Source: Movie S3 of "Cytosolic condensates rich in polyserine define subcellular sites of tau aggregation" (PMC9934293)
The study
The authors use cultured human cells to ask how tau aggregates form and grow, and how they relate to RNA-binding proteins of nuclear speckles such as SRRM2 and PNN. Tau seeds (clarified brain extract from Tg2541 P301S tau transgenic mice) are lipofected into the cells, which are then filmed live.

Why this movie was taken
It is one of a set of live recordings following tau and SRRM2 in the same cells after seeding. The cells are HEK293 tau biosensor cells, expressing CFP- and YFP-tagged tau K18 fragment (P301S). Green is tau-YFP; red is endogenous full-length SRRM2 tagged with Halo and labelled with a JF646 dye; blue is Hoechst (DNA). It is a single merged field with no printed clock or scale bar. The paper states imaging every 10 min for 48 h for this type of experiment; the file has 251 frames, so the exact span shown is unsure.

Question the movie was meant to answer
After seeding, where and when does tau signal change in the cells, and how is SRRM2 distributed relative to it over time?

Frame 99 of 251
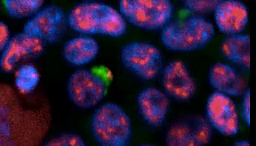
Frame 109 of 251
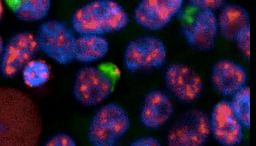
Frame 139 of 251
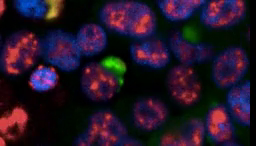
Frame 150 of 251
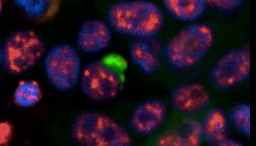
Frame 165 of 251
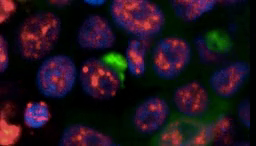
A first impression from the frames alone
SRRM2 abruptly leaves the nucleus and fills an existing tau inclusion. Frames: at 136 the nucleus has SRRM2 patches and the crescent carries tau only. At 139 the nucleus is SRRM2-poor and Hoechst-bright, and the crescent carries both signals. My earlier note places the switch between 137 and 138. No chromosome plate is seen. Inference: the nuclear envelope fails, probably in a dying cell, and the inclusion acts as a sink that SRRM2 penetrates within minutes. This is a different route from the slow, SRRM2-first route of the first inclusion.

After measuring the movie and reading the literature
A nucleus empties its SRRM2 into tau clump
In one cell of this movie the nucleus loses nearly all of the speckle protein SRRM2 between two consecutive frames while the tau clump against it fills with SRRM2, an event the authors already describe, count and name "nuclear collapse".

What caused the nucleus to open was not tested: no envelope, import, viability or mitotic marker was filmed. What can be seen is clear. In one of three tau-inclusion cells followed in this movie, a tau crescent sits against a nucleus with ordinary SRRM2 until frame 137. One frame later the nucleus is nearly empty of SRRM2, the crescent is full of it and the DNA stain is brighter. After correcting for display-colour overlap, nuclear SRRM2 falls from about 70 to 11 and then 7, SRRM2 in the crescent rises from about 15 to 123, and Hoechst about doubles by frame 140. Neighbouring nuclei do not change. The other two inclusion cells keep their nuclear SRRM2 (a check and the movie sheets), so an inclusion alone is not enough.

The event repeats in one cell each of two other movies: S5 for SRRM2, frames 108 to 109, and S8 for PNN, frames 79 to 80. In S5 SRRM2 enters on the side facing the nucleus and takes several frames to spread, so filling is not always complete within minutes. Sampled frames of S4 and S9 showed none.

Release from the nucleus and capture by the touching inclusion fits all three cells. Envelope failure and death are inferences. Mitosis was dismissed too quickly by the first reader: one normal mitosis measured in S5 shows the same one-interval Hoechst jump, 60 to 131, with SRRM2 leaving the chromosomes, and the S8 chromatin is thread-like. But the evidence leans the other way. Cytoplasmic SRRM2 is 22-24 in normal mitosis and only 1-5 in the S5 collapse. In both cells followed to the end, the chromatin stays by the inclusion with no division or rebuilt nucleus, while neighbours divide within about an hour of a visible plate. I put mitotic-type breakdown at about 20%.

The finding is not new. The paper describes rapid (<10 min) bulk movement of SRRM2 from nucleus to tau aggregate, names it nuclear collapse, separates it from the speckle-first routes, shows it in Fig. 4D, Fig. S3C and Movies S5 and S8, and counts it at 33.3% of 51 aggregates. A later preprint finds average NLS-reporter retention unchanged in cells with tau aggregates, consistent with an occasional event. What remains is one more example and the unanswered cause.

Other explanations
1. Mitotic envelope breakdown with failed division, about 20%. For: in 1 normal mitosis measured (S5, 76 to 77), Hoechst mean goes 60 to 131 and red on chromosomes 51 to 13.5 in one interval, as in collapse; the S8 collapsed chromatin is thread-like in a rounded cell. Against: no plate; no division or mitotic exit in 2 of 2 cells followed to the end, while S8 neighbours divide within about an hour of a visible plate; cytoplasmic SRRM2 is 22-24 in normal mitosis but 1-5 in the S5 collapse, though capture could also lower it.
2. Slow export through a sealed envelope, under 5%. Against: near-total loss in one interval with a Hoechst jump.
3. Death-related autofluorescence, under 5%. Against: nuclear SRRM2 vanishes at the same moment and S5 shows a spatial front. No unlabelled dying cell, so not directly excluded.
4. Bleed-through, rescaling or focus, under 2%. Against: stable neighbours, opposite changes in nucleus and crescent.

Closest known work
Nearest: PMC9934293, the source paper (opened): same event, cell line and speed, named and counted. Nothing is left as new except one more example cell and the open cause.
PMC12934672 (opened, passages): same biosensor system; average NLS-mCherry ratio unchanged in cells with tau aggregates; no abrupt event in the passages read.
PMC8243890 (opened, passages): SRRM2 shifts from nucleus to cytoplasm in AD and PS19 tissue; fixed tissue, no timing.
PMC11329780 (opened, passages): polyglutamine aggregates in the nucleus rupture the envelope; different protein and compartment, and its cytosolic-aggregate example shows deformation without NLS loss.

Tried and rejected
Raw RGB in the crescent was rejected as biased by palette overlap and replaced by unmixing. Total-intensity conservation was dropped because the cell is cut by the frame edge. Automatic nuclear area and speckle contrast in S5 before collapse were unstable, so no claim about speckles dissolving beforehand is made. The upper-right tau cell was checked for a second collapse: none, nuclear SRRM2 kept as round bodies. Fate after collapse was followed as a mitosis test and came out mostly against mitosis. Searches for mitotic catastrophe or inclusion capture gave no closer title or abstract.

